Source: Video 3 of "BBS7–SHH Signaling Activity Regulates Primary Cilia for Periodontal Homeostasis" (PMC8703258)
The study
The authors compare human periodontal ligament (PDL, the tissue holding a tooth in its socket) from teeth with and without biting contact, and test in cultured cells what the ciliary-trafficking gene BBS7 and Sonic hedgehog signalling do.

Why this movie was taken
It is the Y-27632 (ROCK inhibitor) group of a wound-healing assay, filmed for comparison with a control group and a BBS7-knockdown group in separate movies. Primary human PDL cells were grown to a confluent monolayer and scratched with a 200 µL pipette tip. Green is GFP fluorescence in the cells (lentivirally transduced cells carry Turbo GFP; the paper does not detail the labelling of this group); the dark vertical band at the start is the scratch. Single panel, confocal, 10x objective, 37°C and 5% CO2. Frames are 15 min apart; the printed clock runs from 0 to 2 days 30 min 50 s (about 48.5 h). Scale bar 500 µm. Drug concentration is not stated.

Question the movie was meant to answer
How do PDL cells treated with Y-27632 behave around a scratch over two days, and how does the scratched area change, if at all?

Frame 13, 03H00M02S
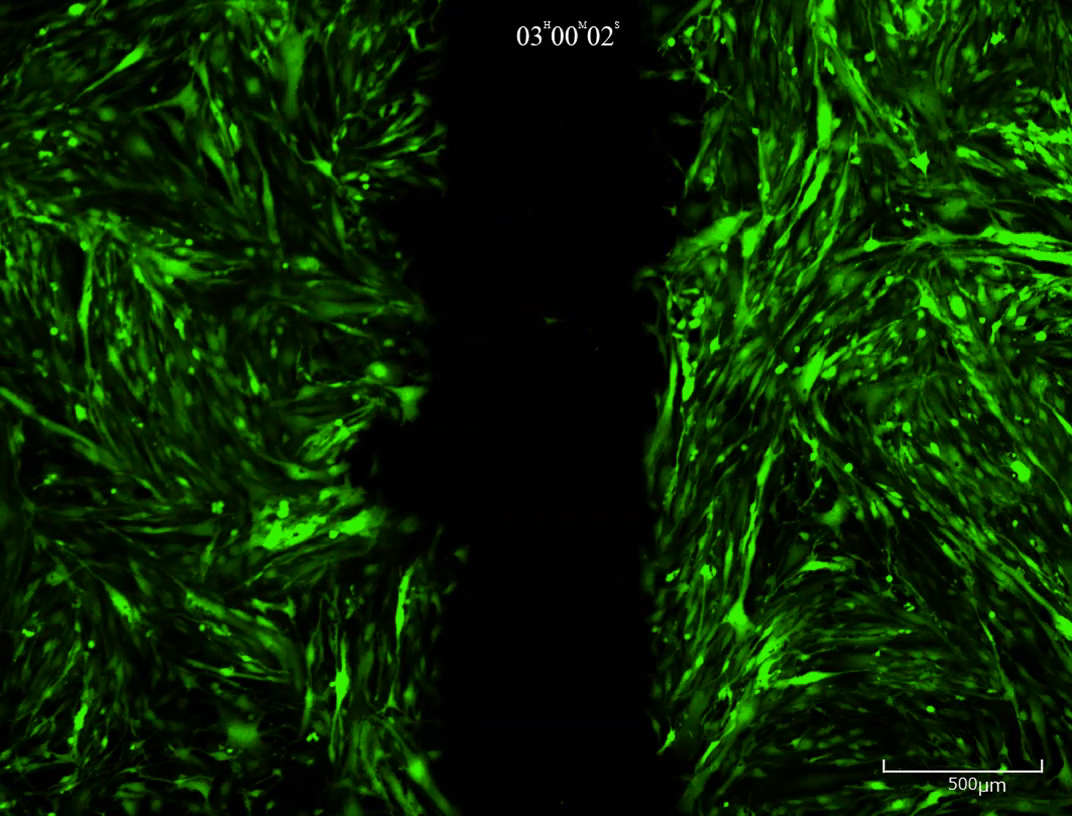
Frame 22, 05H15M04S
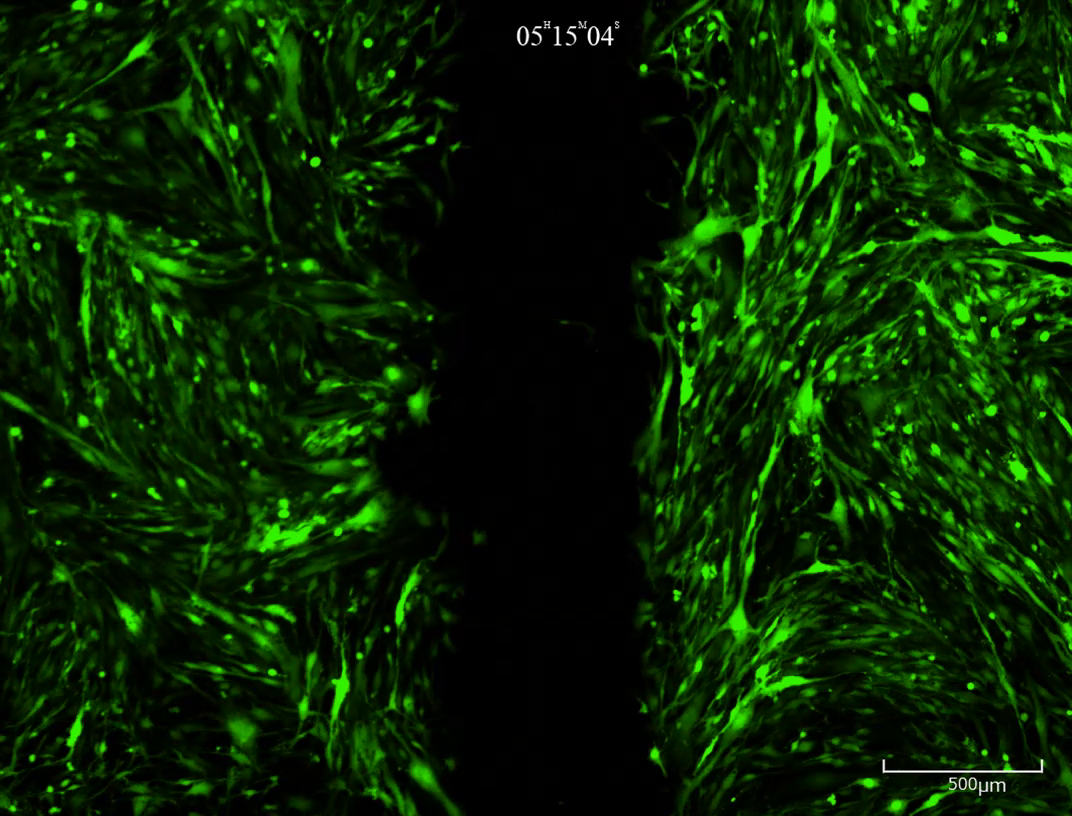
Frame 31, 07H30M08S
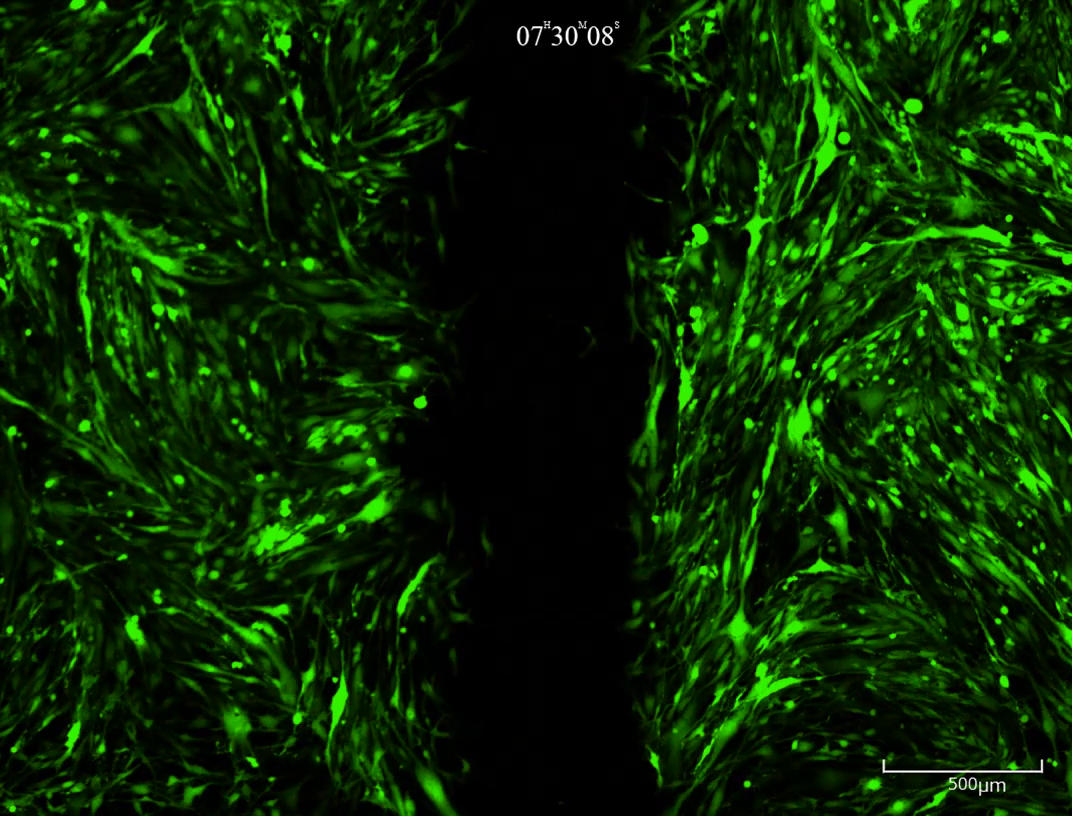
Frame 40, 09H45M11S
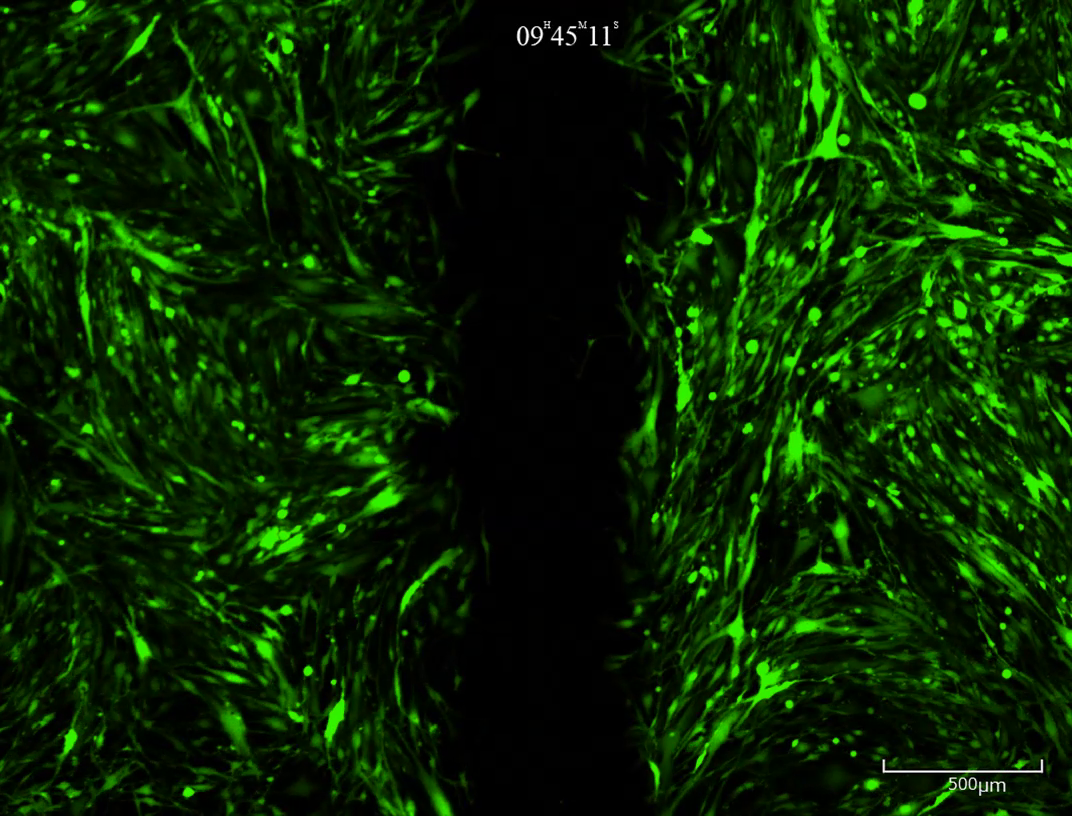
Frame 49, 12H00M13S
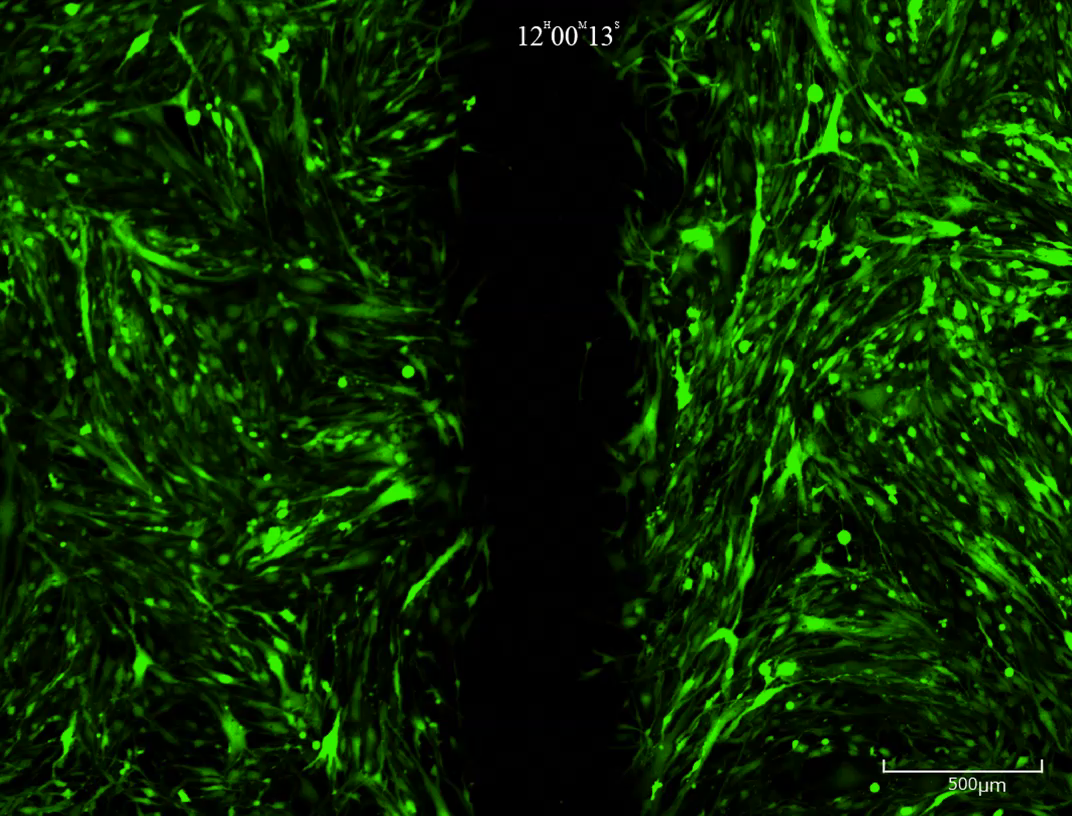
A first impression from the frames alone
Sheet-wide wave of compact bodies with thin processes, partly reversing on the second day. Seen: at time zero cells are mostly filled, overlapping spindles. By about 3 h many bright compact bodies with thin extensions stand out. They are abundant from about 7 h to 30 h, and by about 40-48 h the close-up again holds longer continuous spindles and bundles. Known: in other cells ROCK inhibition dissolves stress fibres and can leave a compact body with thin arms. Inference: this may be a population stellation response with later recovery as the drug wanes or cells compensate. That would make the movie a time course of two contractile states and would confound any single closure rate. Scratch stress, phototoxicity or GFP burden are alternatives, and the control movie also has round cells.

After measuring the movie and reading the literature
Round bodies increase under drug; recovery not shown
In the one movie of periodontal ligament cells given a drug that lowers cell contractility, the share of small round bright bodies rose during the first day and fell somewhat on the second, but sheets without the drug rose and fell by similar amounts, so neither a drug response nor a recovery is shown.

What can be tested speaks against the reading as written. The first reader proposed that under Y-27632 the ligament-cell sheet passes into a state of compact bodies with thin arms and partly recovers as the drug wanes.

A rise and partial fall is in the pixels. With sharpness matched, because blur alone changes the measure, the share of compact bright bodies in the drug movie goes from 0.159 at the start to 0.246 at 22-30 h and 0.199 at 42-48 h, in 2 of 2 sheets. Several thresholds agree on the raw images, and dimming or crowding made by computer does not reproduce it.

The comparison movies remove most of its meaning. In shBBS7 the share rises from 0.093 to 0.179 by 12-18 h, at least as much as in the drug movie, and its left sheet then falls by 0.060, against 0.052 and 0.055 for the two drug sheets. The plain control rises later and does not fall by more than 0.025 in either sheet. So the control differs, but one of two movies without the drug shows a fall of the same size. The paper reports low RhoA and ROCK1 in shBBS7 cells, so a shared cause is possible; it rests on one movie each.

Other parts fail. In 20 randomly drawn compact bodies at 26 h, 2 had clear thin arms, against about 3 of 20 in control (by eye, not blinded). Thin structures do not decline by the end of the drug movie, and alignment does not return. Alignment also falls in control, and more in shBBS7. Compact bodies last about as long in drug and control movies. No travelling wave was seen. Close-ups show mixed objects, including round bodies on dim spread cells and a probable division.

What is seen: one drug movie with the highest share of compact bodies of the three in mid-course, from a sheet that began denser. What is untested: whether the drug, density, division, death or focus in depth causes it. Re-dosing, washout, replicate movies and myosin staining are missing.

The paper gives wound distance, healed area and paths, not a shape time course for Y-27632. Star-like ligament stem cells under this drug are in print. I rate two contractile states with recovery as not shown, a drug contribution to the mid-movie level as possible, and the finding as of low interest.

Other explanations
1. Crowding, division and piling up. For: late rise in control and shBBS7 (0.213, 0.236), denser drug sheet, a probable division. Against: overlay simulation barely moves the measure; it does not itself make a fall. Part of the best explanation, 0.5.
2. Low ROCK activity as a shared cause in the drug and shBBS7 movies. For: both rise by 12-18 h more than control (0.067 and 0.086 against 0.031); the paper reports round shBBS7 cells. Against: two movies, different densities, and shBBS7 falls back to 0.143 although knockdown lasts. 0.2.
3. Focus or sharpness drift. For: blur and sharpening move the measure. Against: course remains after matching. 0.1 as main cause.
4. Phototoxicity, scratch or medium stress. For: early bump in control. Against: drug movie was imaged less often (15 against 10 min). No viability marker. 0.1.
5. Dimming. Mean signal falls 66 to 54 in the first hours. Uniform dimming has no effect; loss confined to cell edges cannot be separated from thinning.
6. Donor, passage or label differences: cannot be excluded.
Likelihoods overlap, since causes can combine.

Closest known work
Nearest, opened: PMC5661246, Y-27632 on human PDL stem cells: star-like morphology, but in colonies at a fixed end point, and faster wound closure. Left as new: only a two-day time course in a confluent sheet, which is not separable here from movies without the drug. PMC3950223, opened: Y-27632 reduces strain-induced actin rearrangement in human PDL cells; no rounding time course. PMC7485707, opened but only a Methods passage returned: abstract reports senescence of dermal fibroblasts under prolonged Y-27632. Abstract only, not opened: PMC4493509 (keratocyte dendritic phenotype) and PMC7683314 (lasting Rho/ROCK down-regulation after transient inhibition in retinal pigment epithelium). Eight searches were made (37 are nine including repeats of theme); no PDL sheet time course was found.

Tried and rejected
My first version called the course absent from the comparison movies and put a drug contribution at 0.6; the sharpness-matched series of all three movies showed otherwise, and I lowered it. Its sentence on the share of the raw fall due to sharpness was wrong: the fall goes from 0.062 to 0.046. It said thin structures rise steadily in all movies; shBBS7 dips first and control falls at the end. Threshold, single-sheet, dimming, gamma and crowding checks do not remove the course. Lifetime of compact bodies is similar in drug and control: 0.42-0.59 against 0.34-0.61 matched at 1 h, 0.16-0.37 against 0.17-0.38 at 4 h, which speaks against a distinct drug-made object. The arm score was unblinded and is small. Two runs returned nothing. Tubule movies were not opened: different cells and assay.

